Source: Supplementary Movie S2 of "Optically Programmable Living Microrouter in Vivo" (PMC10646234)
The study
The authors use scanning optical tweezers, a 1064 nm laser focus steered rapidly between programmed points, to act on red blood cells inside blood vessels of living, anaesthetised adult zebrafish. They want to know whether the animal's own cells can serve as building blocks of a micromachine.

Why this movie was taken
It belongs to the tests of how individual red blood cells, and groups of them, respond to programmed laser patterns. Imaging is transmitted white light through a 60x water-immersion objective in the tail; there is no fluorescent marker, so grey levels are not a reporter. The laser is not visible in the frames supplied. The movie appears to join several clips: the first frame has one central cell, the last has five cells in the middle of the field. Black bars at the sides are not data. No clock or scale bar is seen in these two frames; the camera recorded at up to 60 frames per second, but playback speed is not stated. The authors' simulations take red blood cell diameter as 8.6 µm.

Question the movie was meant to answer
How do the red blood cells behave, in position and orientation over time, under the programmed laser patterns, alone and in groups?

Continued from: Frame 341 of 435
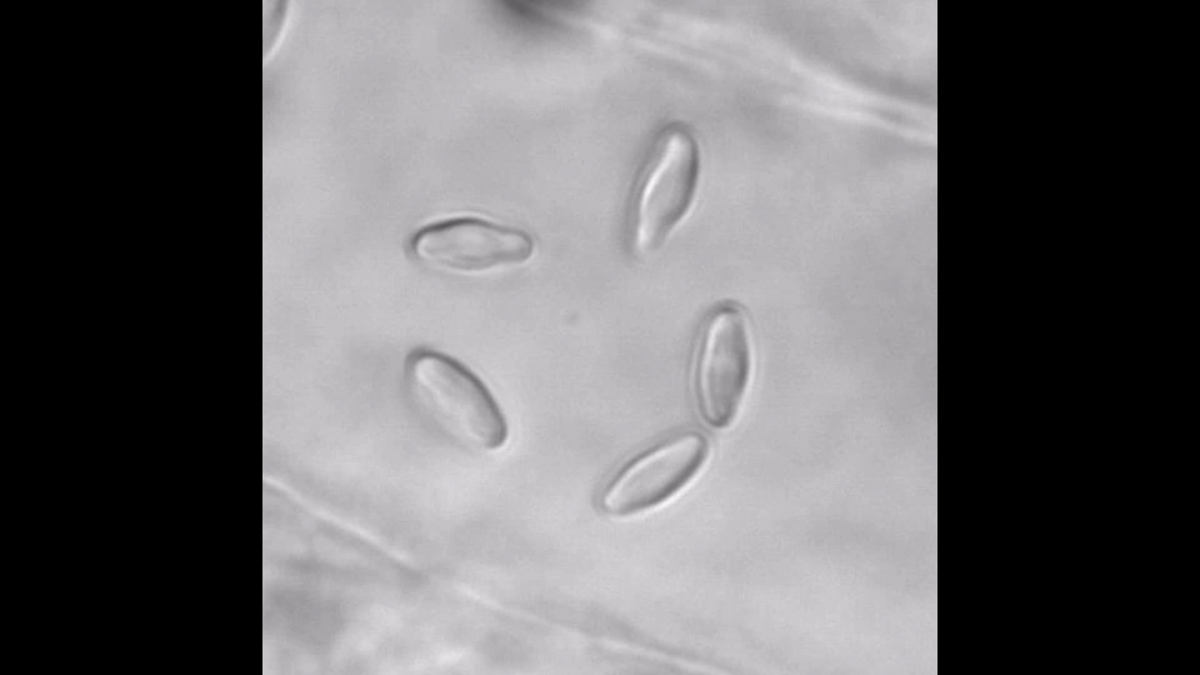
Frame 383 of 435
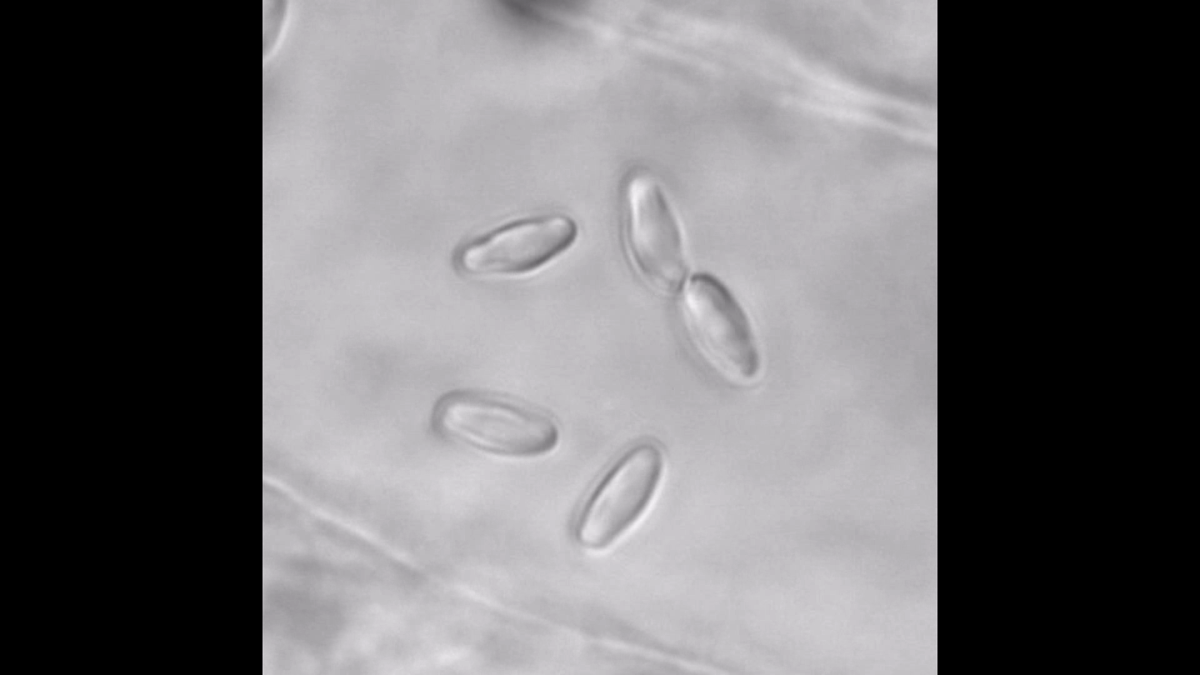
The five red cells are all rotating clockwise together, each in its own place. Each long axis advances about 12.5 degrees per frame, making almost one and a half turns. Each centre traces a small off-centre loop in the same direction, as in the pair. The axes keep nearly fixed angles to one another, so the mixed orientations seen earlier reflect scan patterns with different phases, not cells failing to follow.

If playback speed is unchanged, this is about four-fifths of the pair's rate. Sharing one focus among more cells may call for slower turning, but the program could simply be set that way.

Stirring by five like-turning cells should push them around the ring, yet their loop centres hardly move, so trapping dominates. A small free particle inside the ring does move: it drifts down past the two left-hand cells and then starts across toward the right, the way the inner edges of clockwise rotors would drag the plasma. Off-centre swinging brings some tips together: the two cells nearest the upper wall and right-hand side now appear to touch, though they may differ in depth. After an earlier close approach by this pair, and two by the right-hand cell and its lower neighbour, the cells separated without sticking or losing phase.

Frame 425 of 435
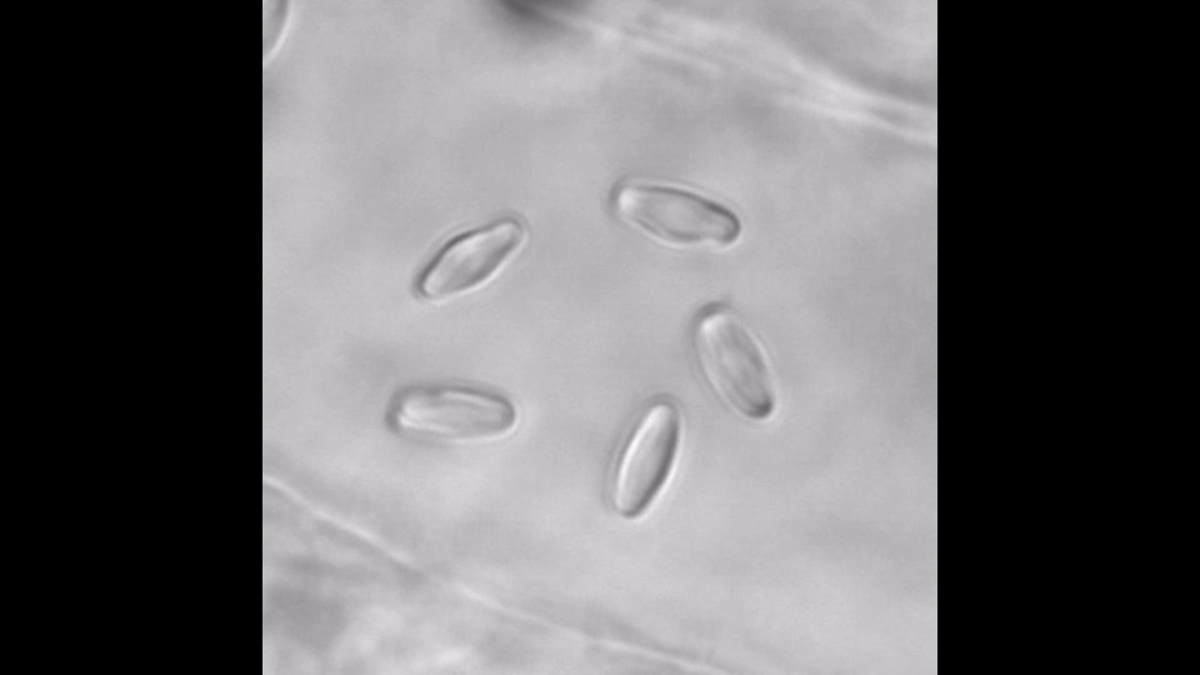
Four red cells keep turning clockwise at their earlier pace, almost one and a half more turns each, but the cell nearest the upper wall slows and then reverses. From about frame 395 it turns at less than half its former rate and falls roughly 55 degrees behind the others. At about 404 it reverses, and then turns anticlockwise at the full 12.5 degrees per frame, completing almost three-quarters of a turn. This is the first clear sign in the group of independent control. Neither vessel flow nor stirring by its neighbours would readily turn one cell against the others, so its scan pattern was very probably reversed by program; slipping alone would not give steady turning the other way.

The reversed cell keeps nearly the same loop centre, so trapping still outweighs plasma coupling. It separates from the right-hand cell after their apparent contact, and later meets the upper-left cell tip to tip for several frames and parts, with no sign of adhesion.

The small particle crosses the ring and, after the reversal, slips out along the right-hand cell's tip, through the gap beside the reversed cell. The two counter-turning cells should both push plasma outward there, so they may be pumping it out; being dragged by the right-hand cell is also possible.

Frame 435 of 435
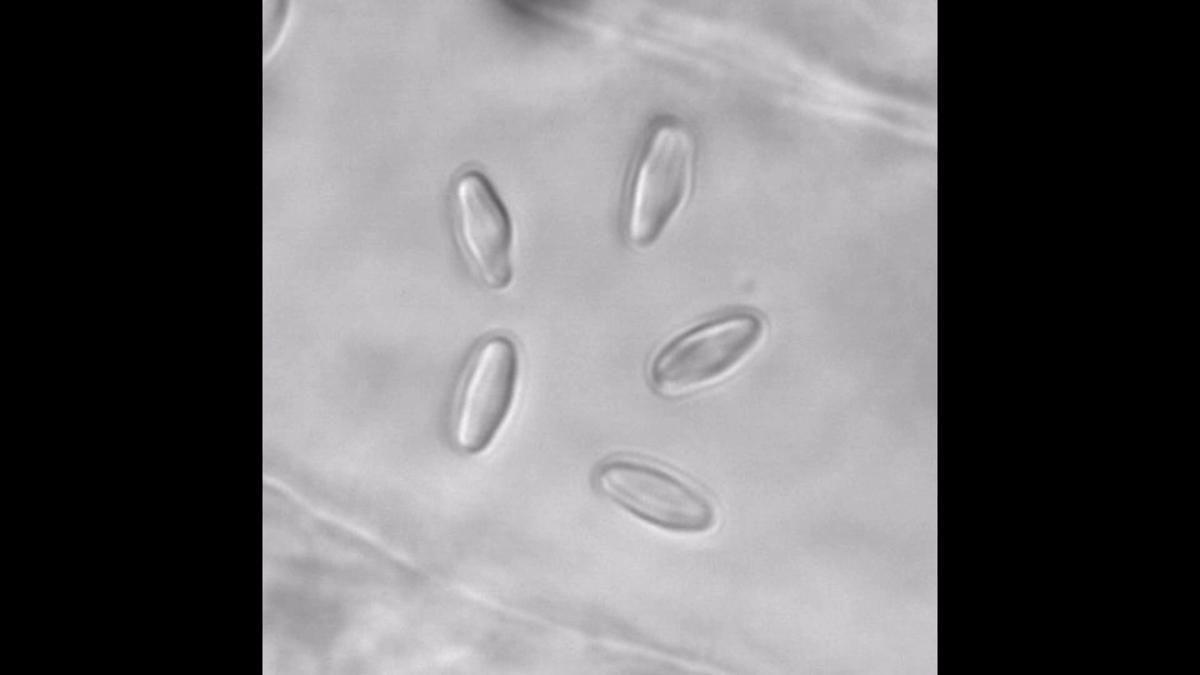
The five red cells are still rotating together in opposite directions: the cell nearest the upper wall turns anticlockwise while the other four turn clockwise. Each turns about a quarter-turn, and uneven steps, including two repeated views near the end, are shared by all five, so they reflect frame timing rather than individual slipping.

Vessel flow cannot readily produce this counter-rotation, and the cell at the field edge stays still. The laser pattern therefore very probably sets each cell's direction separately, though only one cell shows it. The right-hand and lower cells nearly touch or touch at their tips, then part without lag, visible adhesion or displacement. The small particle now lies outside the ring, just beyond the gap between the upper and right-hand cells, and keeps moving slowly away.

The upper cell's outline changes as it turns, while the upper-left cell shows the narrowed tip it had at similar orientations in earlier turns. Its thick middle persists at every angle. These changes favour tilt or reversible deformation over lasting damage. The clip ends with all five still held, so recovery after release remains untested.

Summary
Zebrafish red cells are flat, elongated and optically denser than plasma. A steered laser focus can therefore hold a cell and, by scanning a turning pattern, exert torque on it; plasma viscosity damps any coasting, so the cell follows the current pattern. With no clock, times are frame numbers.

In the first clip (101–194), one cell turned in place about an off-centre point, clockwise for two turns to 148, then anticlockwise for two turns, reversing within a frame at about 15 degrees per frame both ways. Two cells (245–291) turned clockwise in phase at that same rate, holding their spacing although each should stir the other's plasma. Five cells (341–435) turned in a ring at about four-fifths of that rate, with different but nearly fixed relative angles. All turned clockwise until about 395, when the cell nearest the upper wall slowed; at about 404 it reversed and then counter-rotated against the other four to the end. Trapping thus outweighed flow and neighbour coupling. Cells tilted or briefly changed outline, without clear lasting stretching.

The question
The movie answers this largely for position and orientation. It clearly shows that red cells, alone or in groups of two and five, keep their places while their long axes turn repeatedly and in step with a steady pattern. Direction is visible from frame to frame throughout: the reversal at 148 shows that one cell can be turned either way, and the reversal at 404 shows that one cell can turn against four others. Separate control of every cell is not shown. Nor are true speed, laser settings, capture, release, a no-laser control or strong flow, so the limits of control and the cells' recovery remain unknown.

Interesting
1. The upper-left cell of the five has a thick middle at every angle and a narrowed tip that returns at similar orientations in each turn (near 341, 372, 401 and 435). A bulging nucleus probably gives the thick middle; tilt, a weak spot in the microtubule marginal band or uneven trap force could give the tip. Because it recurs, lasting damage is unlikely. Confidence is moderate for recurrence, low for cause. Label nuclei and microtubules, vary laser power and image after release.

2. The rotors probably move plasma. A small particle inside the ring at 341 drifts down past the left-hand cells, crosses near the lower cells, rises along the right-hand cell and leaves, between about 414 and 429, through the gap between that cell and the reversed upper cell. This is the sense in which clockwise rotors should drag fluid inside the ring, and the counter-turning pair should push it outward through that gap. The authors' companion simulation likewise shows a particle leaving a five-cell ring through one gap. Optical pull, slow flow or dragging by one cell could also contribute, and the particle is faint and out of focus for part of the path. Confidence is moderate for the path, low to moderate for the cause. Track several tracers with the upper cell turning each way and with rotation off. Separately, two faint ovals near the upper wall in the first clip shift along it by about a tenth to a fifth of a cell length between 101 and 194, so they may be slow blood cells.

3. Cell tips repeatedly meet and part without visible adhesion, perhaps because of surface charge and glycocalyx, or because they pass at different depths. Confidence is moderate that they do not stick, low that they touch. Use depth imaging and sialidase treatment.

